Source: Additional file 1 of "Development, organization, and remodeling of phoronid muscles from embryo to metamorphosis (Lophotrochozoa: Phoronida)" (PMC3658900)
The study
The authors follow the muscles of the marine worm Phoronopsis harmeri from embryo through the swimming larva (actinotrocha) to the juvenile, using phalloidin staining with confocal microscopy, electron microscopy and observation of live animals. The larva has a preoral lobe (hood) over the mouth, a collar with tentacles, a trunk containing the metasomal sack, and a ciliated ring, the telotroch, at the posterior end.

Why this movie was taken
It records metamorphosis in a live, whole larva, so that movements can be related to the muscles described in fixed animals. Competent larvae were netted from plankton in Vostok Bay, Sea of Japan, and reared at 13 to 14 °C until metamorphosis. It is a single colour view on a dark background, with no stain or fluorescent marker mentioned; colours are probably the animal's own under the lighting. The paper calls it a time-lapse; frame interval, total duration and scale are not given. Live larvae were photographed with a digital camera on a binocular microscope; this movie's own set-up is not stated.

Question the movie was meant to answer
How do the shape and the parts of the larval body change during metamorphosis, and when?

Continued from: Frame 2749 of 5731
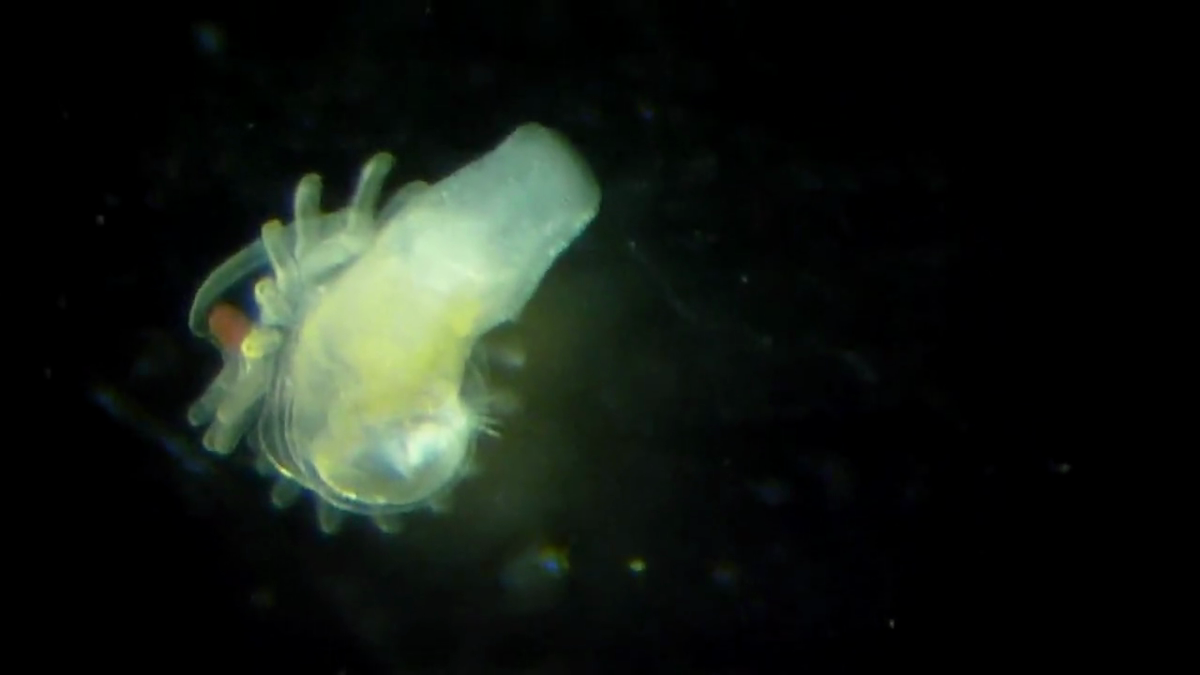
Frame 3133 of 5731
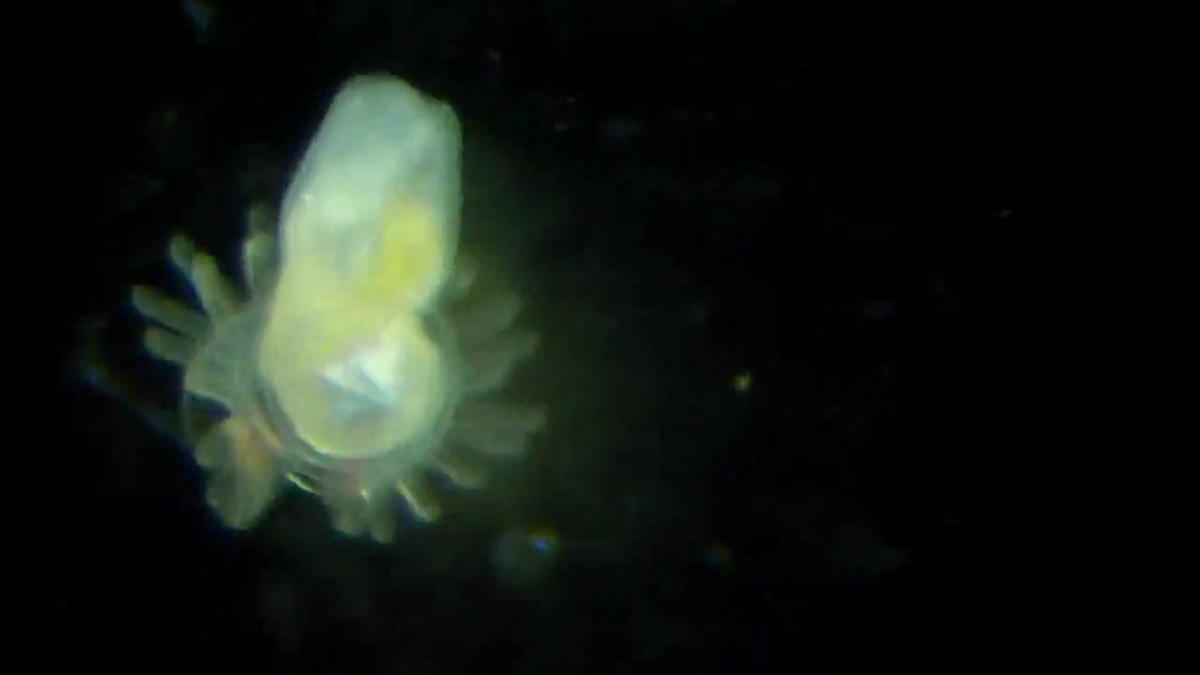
The larva appears to be drawing gut into the everted lobe, probably the metasomal sack. The yellowish mass, probably stomach, which is yellow in this species (PMC4618516), starts as a strand at the lobe's base, creeps along the notch side, and ends as a distinct patch beyond the notch, set off by paler, clearer tissue. This is the best evidence yet that gut follows the sack outward, and it fits the start of a U-bend, although rolling helps expose the patch and two connected limbs cannot be traced. Meanwhile the lobe shortens and broadens, then re-extends to about its earlier length, so gut entry is not matched by lasting elongation.

Late in the interval the animal swings its telotroch end toward the viewer, so the tentacles appear as a crown around it; they are retained, with no new growth implied. The bright star in the middle of that end is probably the telotroch's cilia, gathered and seen end-on, so the ring has not lost them; the hood is poorly resolved in this view. A second faint reddish area near the collar is probably the partner blood mass, seen now that the animal is no longer side-on.

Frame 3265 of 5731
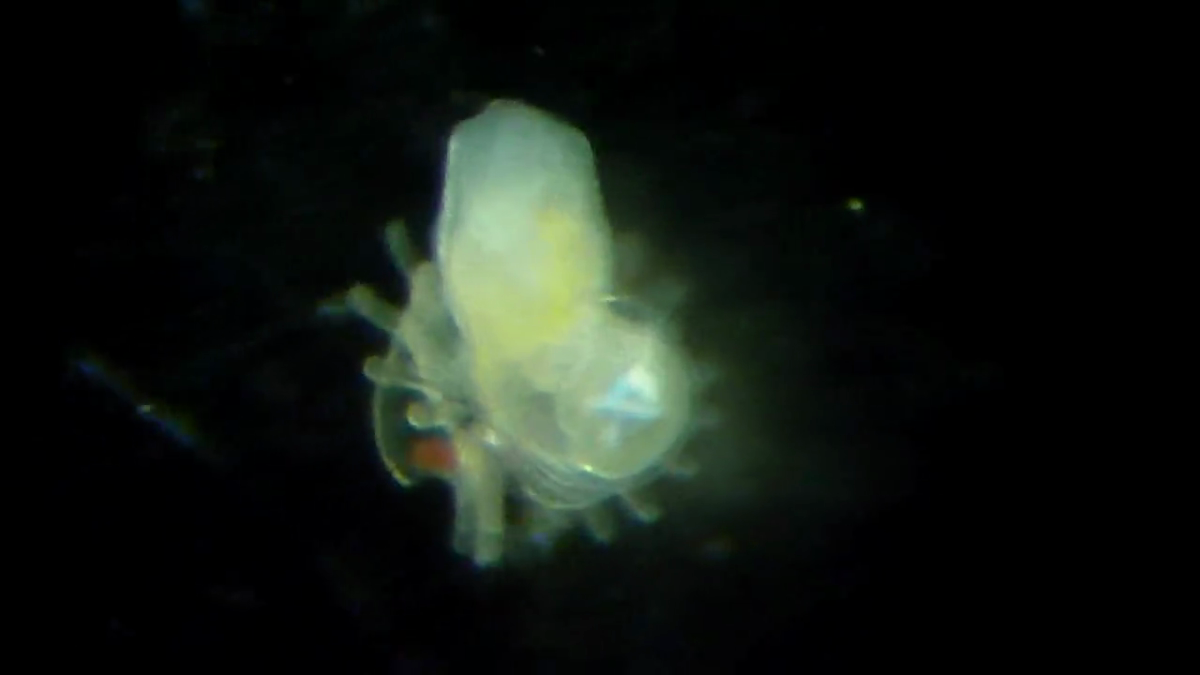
The larva now carries most of its yellowish tissue, probably stomach, in and just behind the everted lobe, while the old trunk toward the telotroch looks emptied. The yellowish strand stays along the notch side. As the animal turns away from its end-on pose, mainly in the second half, the telotroch end changes from dense-rimmed to largely translucent around the bright patch, probably its gathered cilia. This fits gut being drawn out of the larval trunk, but the new angle could also separate tissues that had overlapped; two gut limbs still cannot be traced.

Between telotroch and collar the body wall lies in close parallel folds, probably because longitudinal muscles have shortened a trunk that no longer holds its contents. The lobe does not lengthen; it ends slightly shorter, with a translucent tip.

The turn uncovers the hood's thin curved margin with one discrete red mass inside, so the hood persists. The second reddish area is no longer distinct, probably because its partner or the trunk hides it.

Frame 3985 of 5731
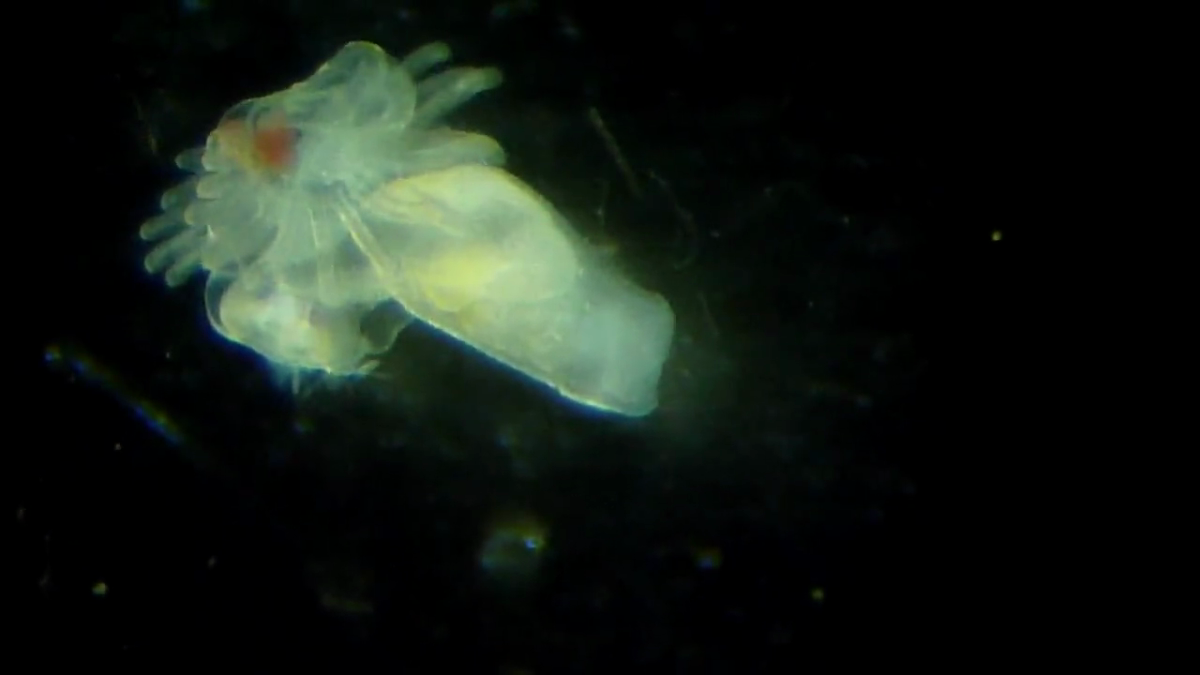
The larva has probably bent its gut into a U inside the everted metasomal sack, which is taking over as the animal's main body axis. Early in the interval the yellow mass, probably stomach, lies in the base of the sack and tapers backward into a strand that crosses the cleared larval trunk toward the telotroch. That is where the funnel-shaped midgut runs in competent larvae of this species (PMC4618516), so the strand is probably the limb leading to the anus. As the animal rolls to a side view, a dense, arched mass appears in the sack, convex toward the translucent tip, with yellowish bands running back along both sides toward the collar. This is the strongest support yet for two gut limbs, although mouth and anus cannot be seen.

The sack first narrows near its end, with a blunt tip, then thickens as dense contents occupy much of its length, probably through alternating wall-muscle contraction and fluid displacement. Meanwhile, the clear space between collar and telotroch shrinks from view and the old trunk becomes a short side pouch, consistent with emptying and collapse, partly exaggerated by rolling. Lines radiating from the collar into the sack may be wall folds or muscle strands.

Tentacles and telotroch cilia persist, while the hood is harder to delimit. Two adjacent red masses briefly separate, as expected of paired blood masses.

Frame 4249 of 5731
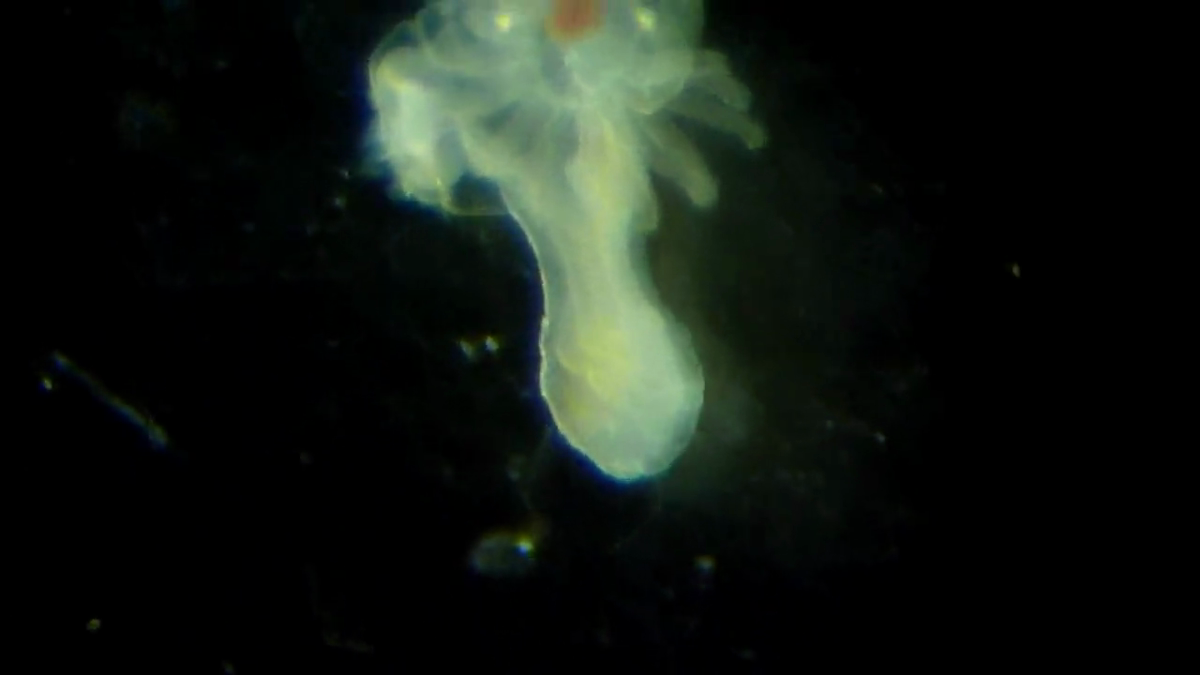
The larva has probably moved its gut bend almost to the end of the everted metasomal sack. The dense, arched mass advances through the first half, then fills the tip as the translucent cap is nearly lost. In the second half the sack's base narrows into a neck while its end rounds into a bulb, with little net lengthening. Circular muscles at the base are probably squeezing fluid and gut outward, much like a peristaltic wave. In this species the end of the sack is the future ampulla, which repeatedly widens and narrows during eversion (PMC4618516), so the bulb is probably one such swelling and not yet a fixed shape.

A yellowish column still links collar and bulb, although the two limbs now overlap and can no longer be told apart. Some of the lines radiating from the collar end as free, blunt fingers in the notch, so those are probably tentacles and not the wall folds or muscle strands I suggested.

Two separate red masses stay distinct until the front end drifts out of view, supporting paired blood masses. The old trunk remains a side pouch with a ciliary fringe.

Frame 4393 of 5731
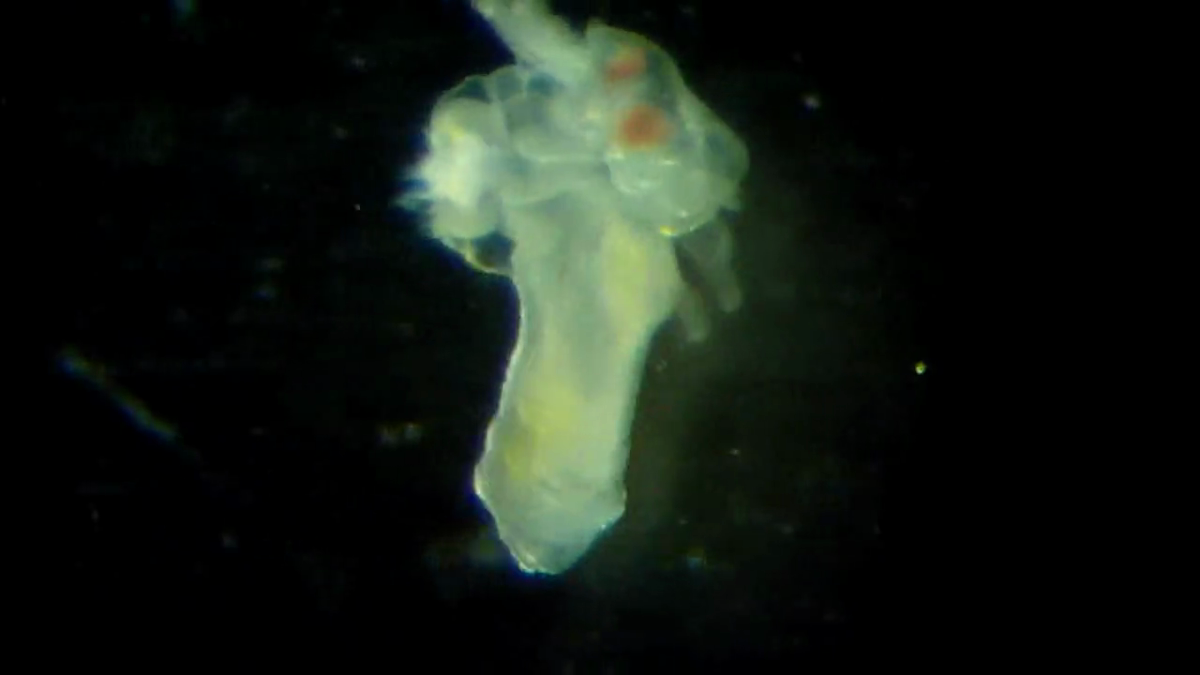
The everted metasomal sack relaxes out of its bulb shape. Its neck widens during the first third until the sack is nearly cylindrical, then the end becomes a blunt cone with shoulders, while overall length hardly changes. Circular muscles at the base have probably relaxed and let fluid flow back, with the shoulders perhaps marking a new contraction at the tip. Losing the bulb does not argue against an ampulla there, because in this species the ampulla is recognised by just such changes in diameter (PMC4618516).

The yellowish gut tissue stays short of the tip, where a paler cap returns. It now shows as one patch beside the collar and another deep in the sack on the telotroch side, joined only by fainter tissue. This fits gut running the sack's length, but not two traceable limbs. Fine lines fan from the collar into the sack wall mid-interval, so some probably are folds or muscle strands after all.

The hood returns to view and increasingly covers nearby tentacles, through bending or rolling. Two red masses remain distinct, and the telotroch keeps its ciliary fringe.

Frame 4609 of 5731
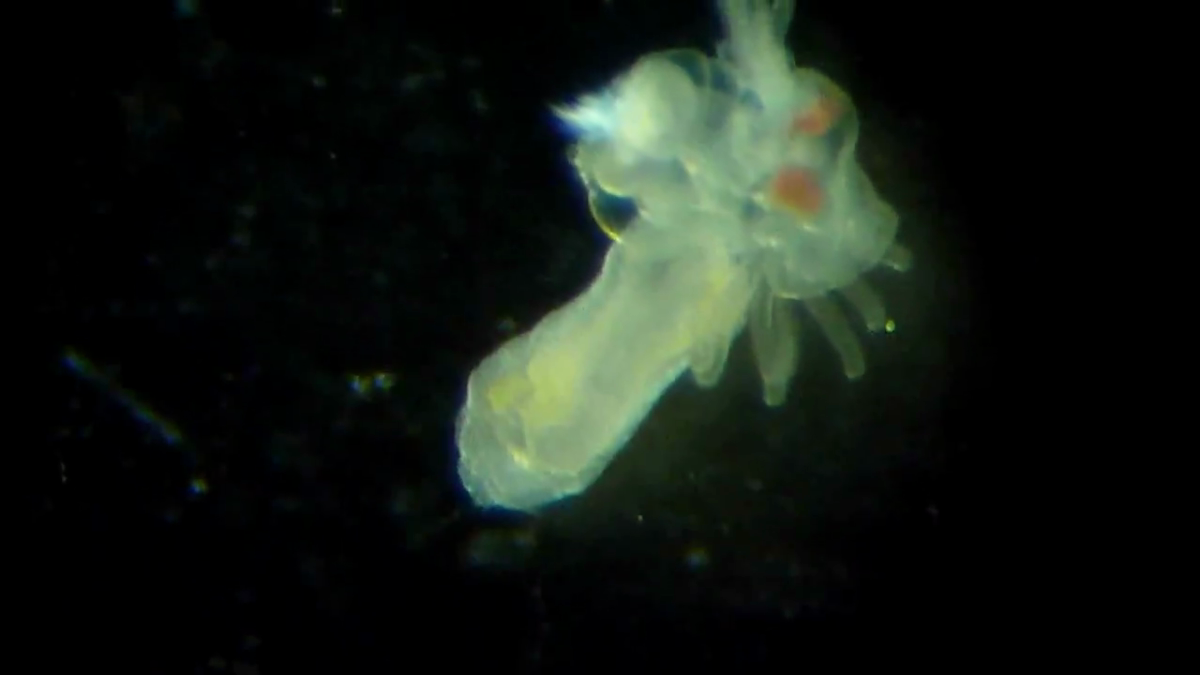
The larva keeps the metasomal sack everted while its contents settle toward the end, so this phase rearranges the new trunk more than it lengthens it. The shouldered cone gradually fills into a rounded end, and the sack finishes slightly shorter and broader, probably as circular muscles near the tip relax. The deep yellowish patch, probably stomach, grows more distinct, and a curved inner margin appears behind the translucent cap. That fits the gut bend, with the other yellowish band running along the opposite side to the collar, though no continuous tube can be followed.

Tentacles spread out beneath the hood, and one peels away from the sack's base: part of what I took for wall or folds there was probably this tentacle. The hood covers much the same extent around the two red masses. The telotroch's cilia gather into a pointed tuft, perhaps because the ring constricts or turns edge-on. Sack and head swing together, so most of the sack's tilt is whole-body turning.

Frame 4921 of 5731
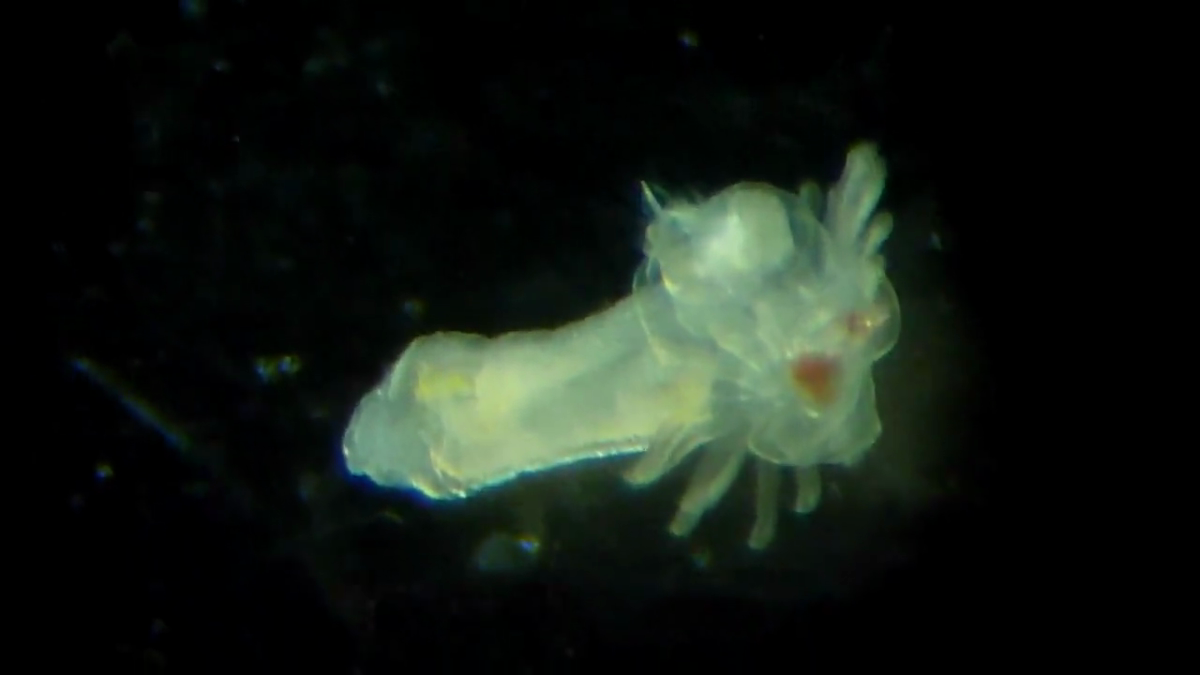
The metasomal sack narrows again at its end, so its rounded shape was another passing contraction state. Shoulders form early in the interval, and the translucent cap then tapers into a cone while overall length changes little. Circular muscles near the tip are probably tightening around fluid. The opaque contents stop at a sharp boundary behind the cap, with one yellowish patch, probably stomach, just inside it and another near the collar. The gut therefore keeps its position along the sack, but its bend cannot be traced.

The clear space between the old trunk and the sack's base has a thin outline of its own, so it is probably a fluid-filled fold of larval body wall and not open water. The sack's base swings across it until only the outline shows over the sack, and the pouch's pale contents look broader. This overlap is mostly a change of pose and does not show the larval trunk collapsing further. The telotroch's ciliary tuft thins to a narrow spike; ciliary loss is possible, but a changed viewing angle is as likely.

One red mass stays compact while the other shrinks to a small spot, through blood-cell movement or concealment. Hood and tentacles persist, and sack, tentacles and telotroch swing together as the whole animal turns.

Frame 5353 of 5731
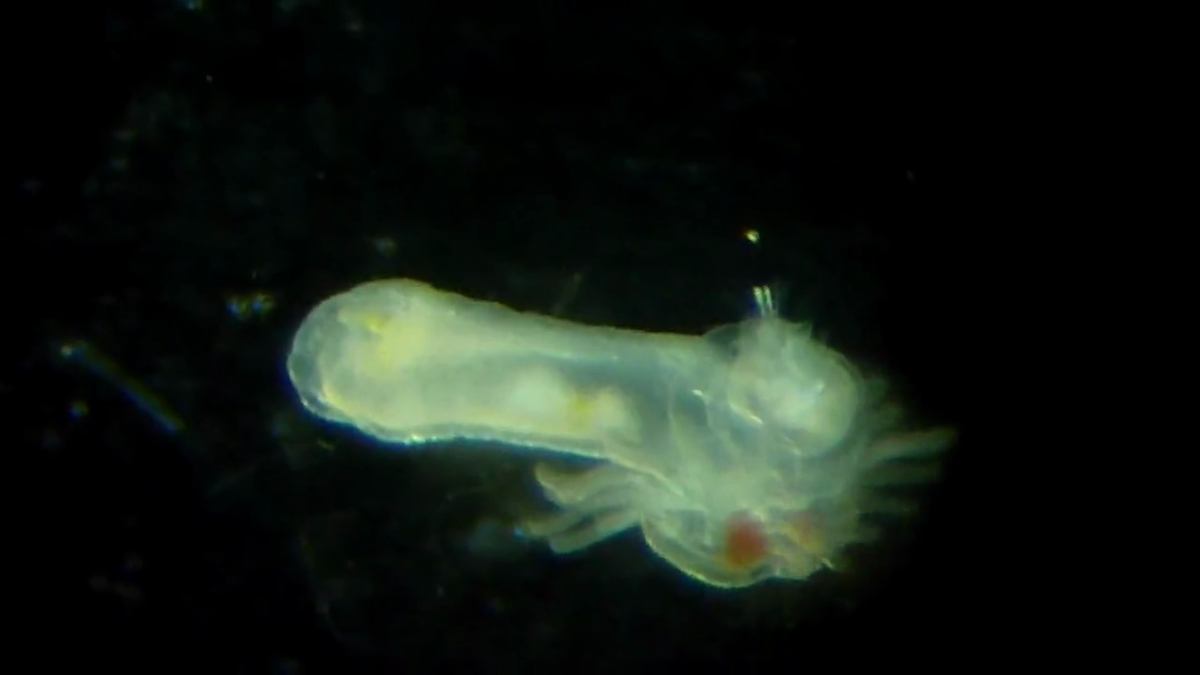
The metasomal sack passes through another squeeze and release, this time ending about a fifth longer along its visible axis. Its conical tip fills into a bulb while the base narrows to a neck, then the neck widens and the sack evens into a round-ended cylinder. A circular-muscle contraction near the base probably drives fluid tipward, and relaxation lets it spread back; rolling may exaggerate the gain.

The yellowish patch formerly beside the collar now lies farther along the sack, leaving translucent, probably fluid-filled space behind it, so gut has probably moved deeper. Pale bands along opposite sides of a clearer channel meet near the tip. This strengthens the U-bend reading, although continuous gut walls still cannot be followed.

The second red mass enlarges again before fading, so its earlier shrinkage was probably concealment rather than blood loss. The telotroch tuft reappears as distinct bundles, weakening my suggestion of ciliary loss. A bright speck near the tuft holds almost still while the animal moves away from it, so it is probably a drifting particle and gives no sign of shedding. Hood and tentacles persist.

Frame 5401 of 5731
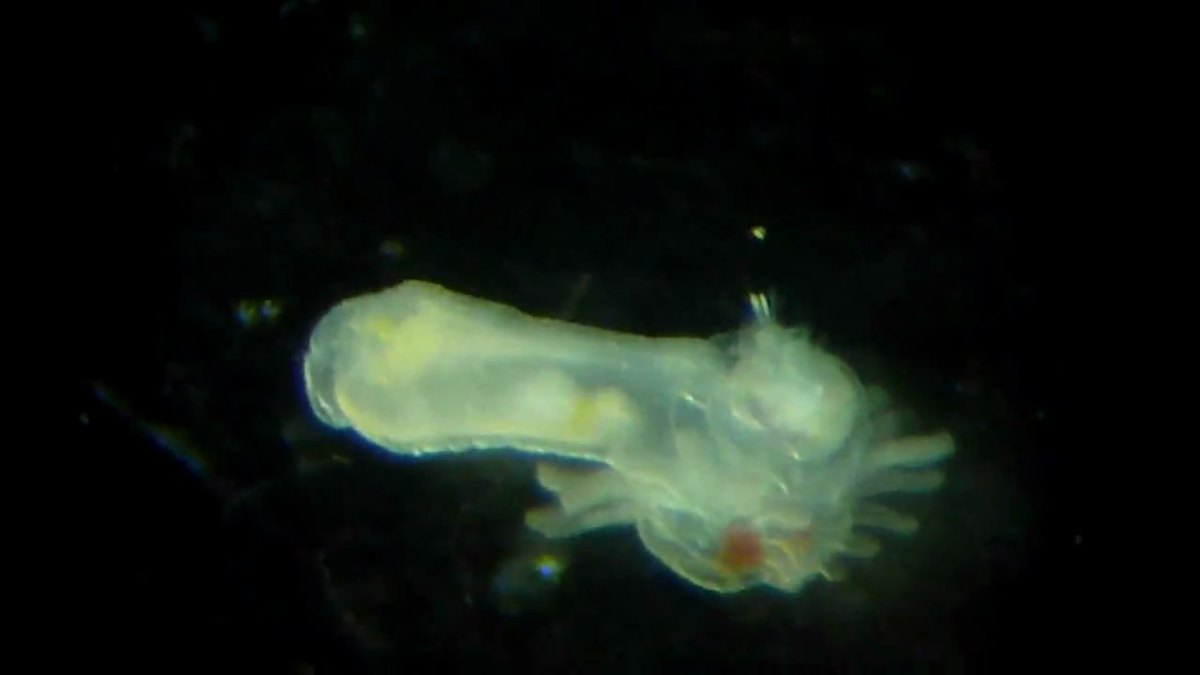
The metasomal sack begins another squeeze at its tip, while the gut inside stays where it was. From about a third of the way through, the evenly rounded end becomes angular: a shoulder rises on the telotroch side, a step forms on the tentacle side, and a smaller translucent cap stands out between them. The rest of the sack keeps nearly the same width and length, so circular muscles near the end are probably tightening locally around fluid, as in the earlier shouldered shapes.

The two yellowish patches, probably stomach or neighbouring gut, keep their spacing, so this contraction moves no gut. A bright curved edge becomes clearer behind the cap, consistent with the gut bend lying there, though a slight focus change may help reveal it.

Tentacles, hood, the larger red mass and the telotroch's ciliary bundles persist. The speck beyond those bundles shifts much like surrounding particles, giving no evidence of strong ciliary flow or of active shedding.

